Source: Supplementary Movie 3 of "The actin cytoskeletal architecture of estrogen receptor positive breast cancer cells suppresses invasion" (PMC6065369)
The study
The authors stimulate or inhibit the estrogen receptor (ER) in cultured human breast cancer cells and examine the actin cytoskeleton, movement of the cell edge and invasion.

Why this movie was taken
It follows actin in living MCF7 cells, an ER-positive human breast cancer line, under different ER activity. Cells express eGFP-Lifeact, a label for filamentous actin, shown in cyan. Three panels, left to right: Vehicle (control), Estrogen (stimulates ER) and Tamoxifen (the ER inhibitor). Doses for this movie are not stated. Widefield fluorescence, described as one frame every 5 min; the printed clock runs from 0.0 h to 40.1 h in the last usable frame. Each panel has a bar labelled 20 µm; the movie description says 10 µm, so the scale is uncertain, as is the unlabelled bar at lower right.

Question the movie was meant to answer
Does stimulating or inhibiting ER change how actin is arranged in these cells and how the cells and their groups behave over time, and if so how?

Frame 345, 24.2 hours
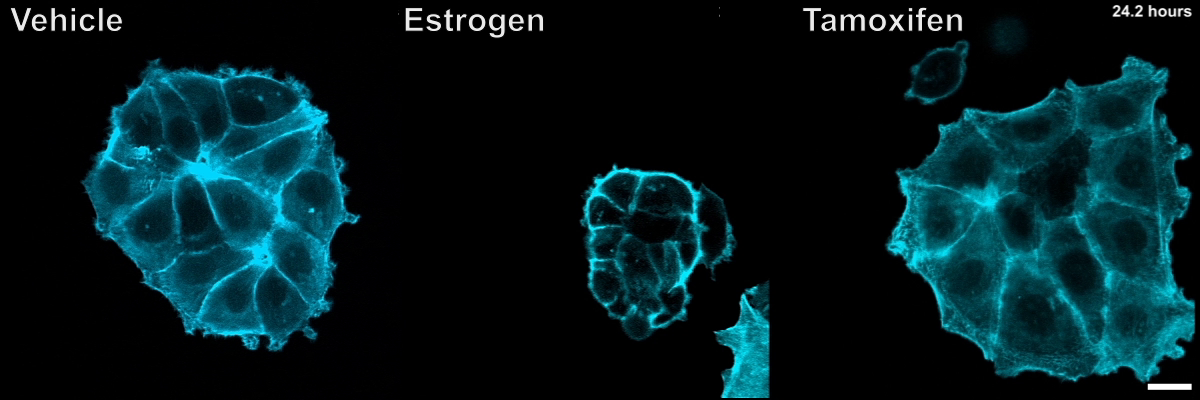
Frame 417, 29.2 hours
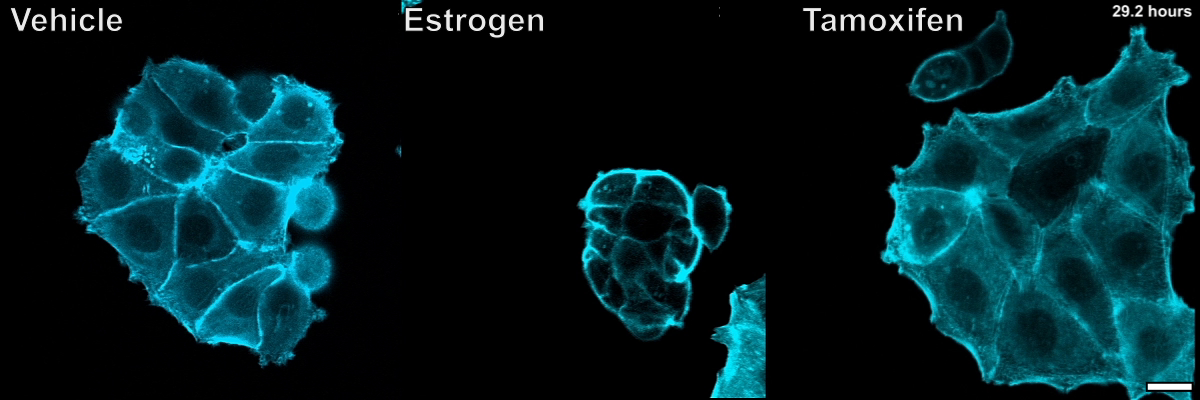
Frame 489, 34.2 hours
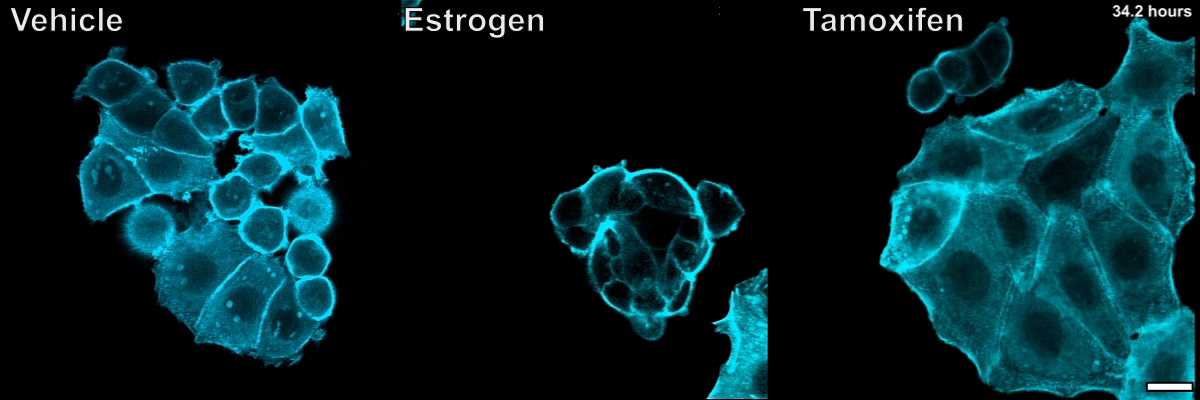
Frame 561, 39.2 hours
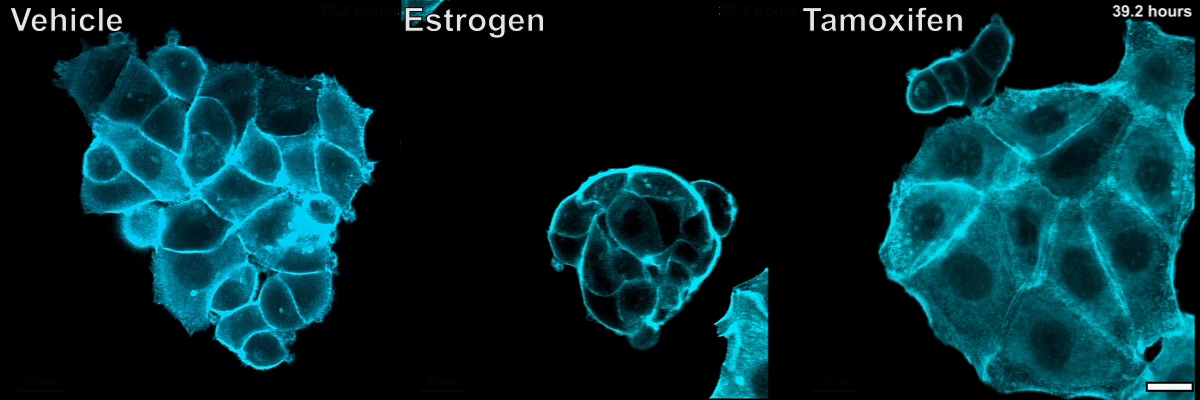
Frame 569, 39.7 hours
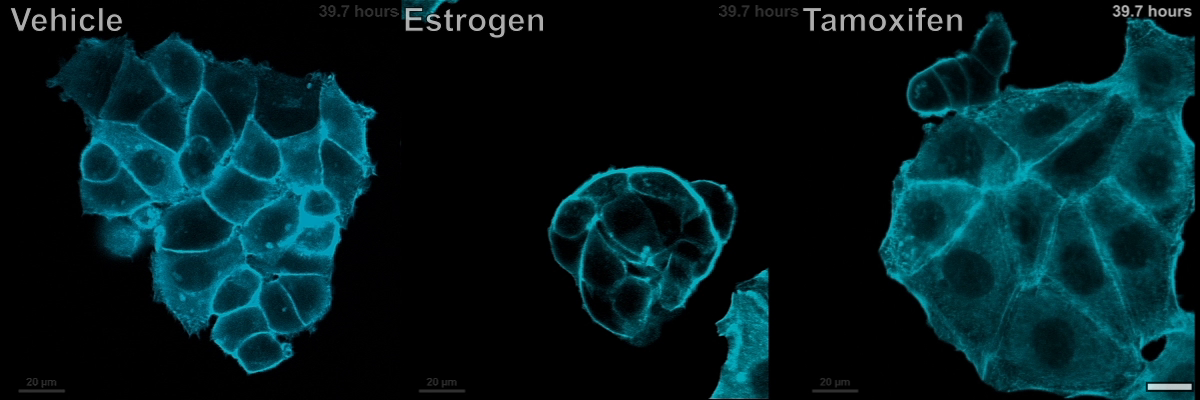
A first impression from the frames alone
Late rounding is prolonged in vehicle cells but not in tamoxifen cells at overlapping clock times. Frames: early vehicle rounding resolves in about 1.5 h. In the second bout, two cells that do divide stay round for about 5-6 h and the first flank ball for about 11 h. The two detached tamoxifen cells round at about 24 h and 30.5 h, and each leaves a pair after roughly 2 h. If illumination was the same, accumulated light alone does not easily explain a delay seen in only one panel. Inference: mitotic delay may depend on Lifeact level (the detached tamoxifen cells are dimmer), crowding, ploidy or drug state. Division is inferred without a DNA label, and only two tamoxifen cells are compared.

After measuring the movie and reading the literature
Only some control cells stay round too long
In one untreated island of breast cancer cells, 4 of 14 late-rounding cells stayed round for about 5 to 12 hours, but 8 of 14 took 2.3 hours or less, like the two late tamoxifen cells, so the film does not show a difference between treatments.

What cannot be tested comes first: there is no DNA label, no light-dose series, no known exposure per panel and no second island. Cells round up to divide, so time from rounding to furrow is only a stand-in for mitotic length.

The first reader compared three slow vehicle cells with two tamoxifen cells and proposed that late mitosis was delayed only in vehicle. The named cells are real: about 12, 6.0 and 4.9 h, against 1.9 and 2.2 h in tamoxifen. Of the tamoxifen cells only the second starts within the vehicle bout.

The contrast weakens when the rest of the vehicle island is scored. Eleven more cells round in the same bout. Of all 14, four exceed 4 h, two take about 3 h and eight take 2.3 h or less; the median, 2.2 h, matches the tamoxifen pair (p=0.7), and two random vehicle cells would both look fast 31% of the time. Fast and slow cells are neighbours at the same time. A disc score supports the long and short vehicle cells, but it overstates ends and failed on both tamoxifen cells, whose times rest on the eye.

Some results go against this reading. No late tamoxifen cell (0 of 2) is slow, so a drug effect is not excluded. Early vehicle cells took about 1.1-1.3 h, so late division may be generally longer; the tamoxifen panel, with one early cell at about 1.2 h, leans the same way. Light stress is therefore plausible, but simple accumulation does not fit: three of the four slow cells are among the first four to round and the last three take 1.2-2.2 h. That trend is post hoc, in one island. Lifeact brightness did not predict duration (rho -0.06 while round; -0.44, p=0.12, beforehand), although focus and display limit this test.

The two other movies opened last under an hour and cannot repeat the test. In Fig. 2 and the passages I read, the source paper reports 48 h proliferation counts and no mitotic timing; other figures were not opened. Published work shows that light can lengthen rounding-to-division time unevenly and NEBD-to-segregation time, while in PC3 cells mitotic delay was not a sensitive readout.

Seen: 4 of 14 slow vehicle cells in one island. Untested: why. A vehicle-versus-tamoxifen difference is not shown.

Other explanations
1. Light stress, unequal between cells (35% as a contributor). FOR: late cells are longer than early ones in both panels, on few cells; imaging light is known to lengthen mitosis. AGAINST steady accumulation alone: 3 of the 4 slow cells are among the first four to round (26.5-27.4 h), and the last three (34.5-36.4 h) take 1.2-2.2 h; onset versus duration rho -0.78, p=0.001. That correlation is post hoc, in one island, and the end of the movie favours it, though all 14 rounded cells resolved before the end. No dose control.
2. Lifeact level sets the delay (5%). FOR: the two tamoxifen cells are dim (29, 46). AGAINST: within vehicle, brightness while round versus duration rho -0.06, p=0.84; brightness beforehand rho -0.44, p=0.12 (not significant, opposite sign). Bright D (160) and J (163) are fast, dim C (56) takes 4.9 h. But A, B and F (143, 130, 126) are fairly bright, and the 8-bit values depend on focus and display, so a weak link is not excluded.
3. Drug state (5%). FOR: 0 of 2 tamoxifen cells are slow. AGAINST: p=0.7, a 31% chance match.
4. Crowding (5%). Free-edge A and B are slow, free-edge K and L fast; not measured.
5. Ploidy or checkpoint state: untestable without DNA or checkpoint labels.
6. Artefact or non-mitotic balls (5%). No repeated frames; B, C, F split. G and I unclear.
7. Different exposure per panel: cannot be tested; no exposure for this movie in the passages read.

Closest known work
Nearest, opened: PMC12738901, PhotoFiTT. Same readout, rounding to two daughters; time rises with light dose from 30 to over 55 min in CHO, with heterogeneous populations and arrested round cells at high dose. Differs: controlled dose, other cells, minutes not hours.
Opened: PMC10620154: strong 488 nm imaging prolongs mitosis in RPE1 (about 20 to 29 min), plotted against time of entry. Differs: DNA label, dose control.
Opened: PMC8718804: in PC3 cells under blue light, rounding-to-cytokinesis time showed no significant rise and was a sparser, less sensitive readout than motility; two example cells took 60 and 115 min. This speaks against using a few mitoses as evidence of light damage.
Abstracts only: PMC8576398, PMC11599240, high Lifeact disturbs muscle actin; nothing on mitosis.
Searches on tamoxifen/estrogen and mitotic duration and on MCF7 mitotic duration gave no match in titles and openings; I have no published MCF7 baseline.
Left as new: only that 4 of 14 rounded cells in one MCF7 Lifeact island took 5-12 h while neighbours were fast.

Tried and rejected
Disc score as the sole timer: rejected, ends overstated and five tracks failed; its first version returned no output. Duplicated frames: none. Brightness step at the clock gap: vehicle 112 to 104, estrogen 121 to 115, tamoxifen 91 to 89 by frame 335; small, but true illumination is unknown. Estrogen panel as a third group: stacked and crowded, 0 cells scored. Tamoxifen main island: one early division; no further rounding in the sampled frames, which are 10-50 frames apart and could miss a short one.

